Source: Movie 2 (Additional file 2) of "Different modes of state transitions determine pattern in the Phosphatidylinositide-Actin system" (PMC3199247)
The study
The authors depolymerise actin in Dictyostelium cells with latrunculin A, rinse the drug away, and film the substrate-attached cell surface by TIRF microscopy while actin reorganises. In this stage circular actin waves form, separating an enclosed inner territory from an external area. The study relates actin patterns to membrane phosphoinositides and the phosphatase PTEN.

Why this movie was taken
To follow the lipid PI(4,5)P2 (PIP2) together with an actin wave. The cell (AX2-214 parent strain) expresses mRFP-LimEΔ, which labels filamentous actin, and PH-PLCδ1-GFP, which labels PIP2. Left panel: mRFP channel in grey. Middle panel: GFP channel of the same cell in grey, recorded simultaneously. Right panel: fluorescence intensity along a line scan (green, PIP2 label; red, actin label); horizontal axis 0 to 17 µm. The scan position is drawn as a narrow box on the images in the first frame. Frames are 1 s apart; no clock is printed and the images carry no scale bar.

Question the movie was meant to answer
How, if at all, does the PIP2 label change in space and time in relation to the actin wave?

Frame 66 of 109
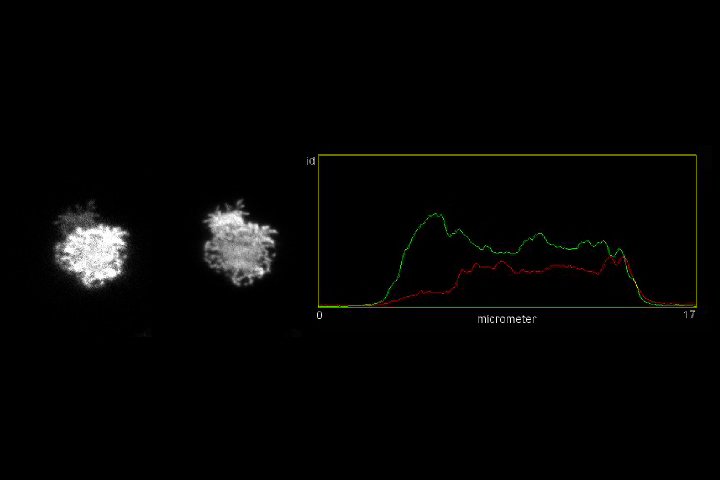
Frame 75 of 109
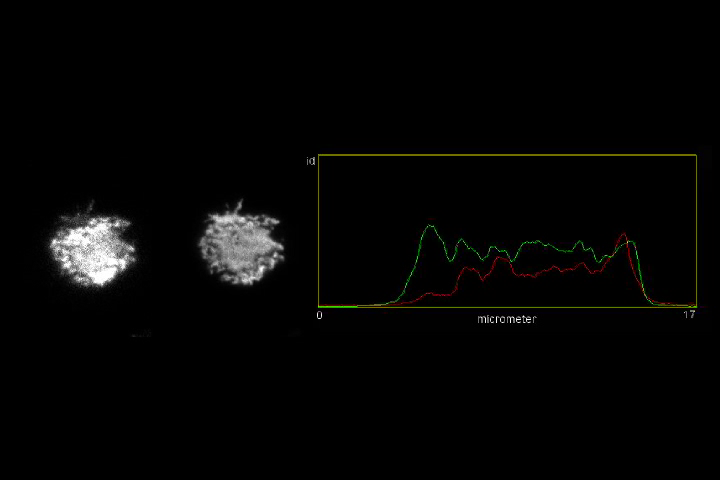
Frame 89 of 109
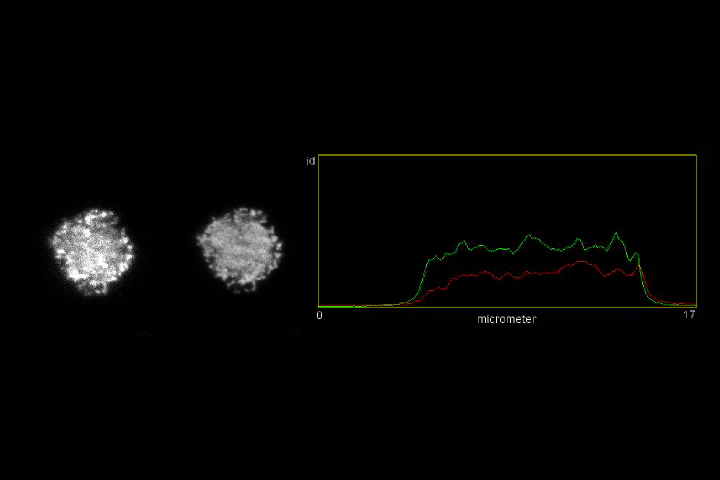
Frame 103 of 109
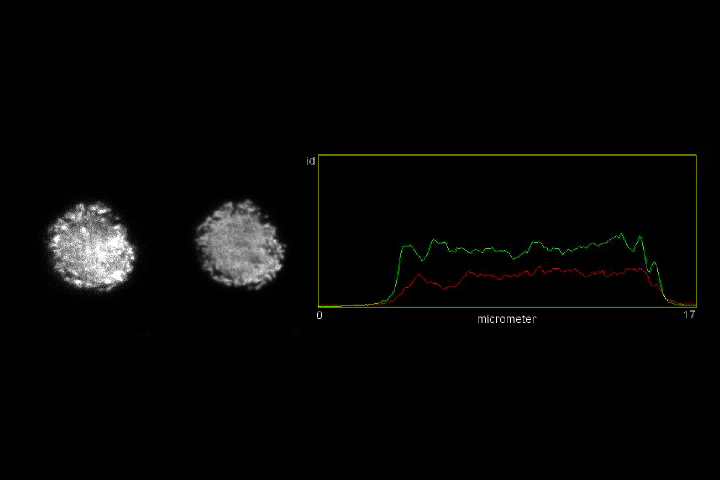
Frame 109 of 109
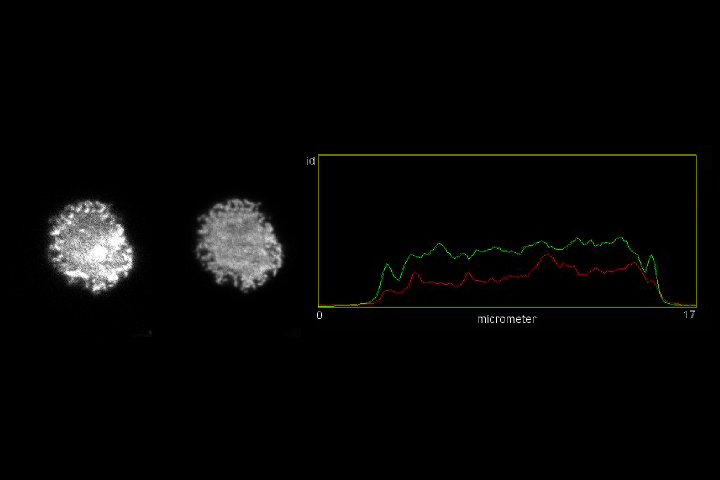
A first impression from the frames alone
Lipid state switches before dense actin arrives. In this last strip PIP2 falls to the within-wave level by about frame 80, while the outer micrometre stays actin-poor until about frames 88-89. Narrow PIP2 dips also sit at the foot of the actin step, not under it, in frames 43-44 and 75. Together these suggest that PIP2 loss can run ahead of filament assembly, so the travelling event may be a lipid or signalling front that actin follows. Thinning edge contact and membrane lifting could mimic the early loss.

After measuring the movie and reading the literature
Lipid marker dims seconds before dense actin arrives
In the one spreading amoeba filmed, the marker for the membrane lipid PIP2 dimmed a few seconds before dense actin arrived at most places measured, but without a neutral membrane marker it is unknown how much of this is membrane lifting off the glass.

As the actin wave spreads over the underside of this cell, it converts bright, PIP2-rich membrane into dimmer inner territory. The first reader proposed that the lipid switches before dense actin arrives. Two limits come first: the movie contains one cell and one expanding front, and there is no inert membrane marker, so lipid loss and membrane lifting cannot be fully separated.

The sighting is correct. In the last strip PIP2 reaches the inner level between about frames 75 and 80, while actin there stays low until about 89-90. The dips at the foot of the actin step are real.

I found an unreported flaw: GFP is displaced about 1.6 pixels up and 0.9 right of actin, the same in both PIP2 movies and in all parts of the cell. It mimics a PIP2 lead, but only of about 0.12 µm. After correction PIP2 still falls first in 26 of 28 small blocks, median 6 s (range 4-8). Synthetic lags were recovered correctly.

The lead is uneven. More than 1.2 µm from the free edge it is 3 s (13 of 16 blocks); beyond 2 µm the range touches zero (7 of 10); near the edge it is 10 s. The unsaturated trace gives 8 of 10 positions PIP2-first, but no lead at the earliest two. Because the spatial offset stays near half a micrometre, I infer that a slowing, jerky front stretches the delay near the edge; the paper describes jumps.

Membrane lifting adds to it. In the late strip PIP2 drops below the inner level and rebounds with actin, and pixels with such undershoot show 10 s against 4 s elsewhere. Yet dividing GFP by the fall in basal red leaves 5 s overall, and edge pixels without undershoot still give 9 s. Lifting is therefore unlikely to be everything, though red is a poor contact marker.

Other movies give no independent support: the retracting wave is split 5/5/1 and PTEN shows a median of zero. Fig 3D shows PIP2 beginning to fall early but still fairly high under rising actin, and Fig 3A/B put PIP3 and Ras at or behind the actin peak. So 'a signalling front that actin follows' is untested.

The paper reports the decline but no lag in what I read. Miao et al. already describe PIP2-Ras antagonism and signalling waves that run without actin. What remains new is a modest timing estimate from one cell.

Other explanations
(1) Contact loss/membrane lifting explains the whole lead, about 22%. For: edge withdrawal, undershoot and rebound (late pixels: minimum/inner plateau 0.76, 63% below 0.85; early 1.07, 20%). Against: 8 s before actin the late strip has GFP at 0.63 but basal red at 0.90; lag survives the red correction and exclusion of undershoot pixels (4 s, 19 of 21 blocks); established free edges show the labels falling off almost together (0.51 v 0.45 one pixel in). Not excluded: red is not a membrane label and is a weaker probe of lifting.
(2) Threshold and shape effects (gradual PIP2 fall, sharp actin rise, narrow-cap blur, jerky front), about 12%. For: first positions lag 0 or -1 s; half-level depends on the external level chosen. Against: frames 57-66, PIP2 half-fall at -0.3 µm where actin has risen a few percent.
(3) Channel misregistration alone, about 3%: real and in the right direction, but only 0.12 µm; median stays 6 s.
(4) Bleaching or saturation, about 3%: cap brightness recovers in Movie 3; clipping works against the effect (inference).

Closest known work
Nearest: PMC6413885 (Miao 2019; opened). Same: Dictyostelium waves; signalling network separable from actin; Ras/Rap and PIP2 antagonise; lowering PIP2 expands PHcrac waves even in latrunculin; cites this source for PIP2 falling in active zones. Differs: no PIP2-to-LimE lag in passages read; its earliest signal sensor peaks with LimE but is broader, which fits a broad early shoulder rather than an earlier peak. What is left as new: a size and timing for the PIP2 lead, in one cell. PMC3199247 (source; opened): same movie, no lag stated. PMC2851664 (opened): waves arise at the border of PIP3-rich membrane; no PIP2 timing found. PMC8855053 (opened): shallow PI(4,5)P2 reporter gradients; no wave timing found. PMC3669376 and PMC3991602: opened; no PIP2 lead found in passages read. PMC6203803: abstract only.

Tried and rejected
Misregistration as the full cause (real, too small). Bleaching and saturation. Outer micrometre as a generic actin-poor rim (not seen at established edges). Movie 4 PTEN as support (median 0 s). Movie 3 as mirror test (5/5/1 split). My earlier view that lifting is the main reason for the long edge lag: weakened, since edge pixels without undershoot still give 9 s and red-corrected edge lag is 8-9 s. Outline masks for registration gave larger, unstable shifts (to 3.6 px) because the dim actin cap biases them; doubling the correction still left 5 s.

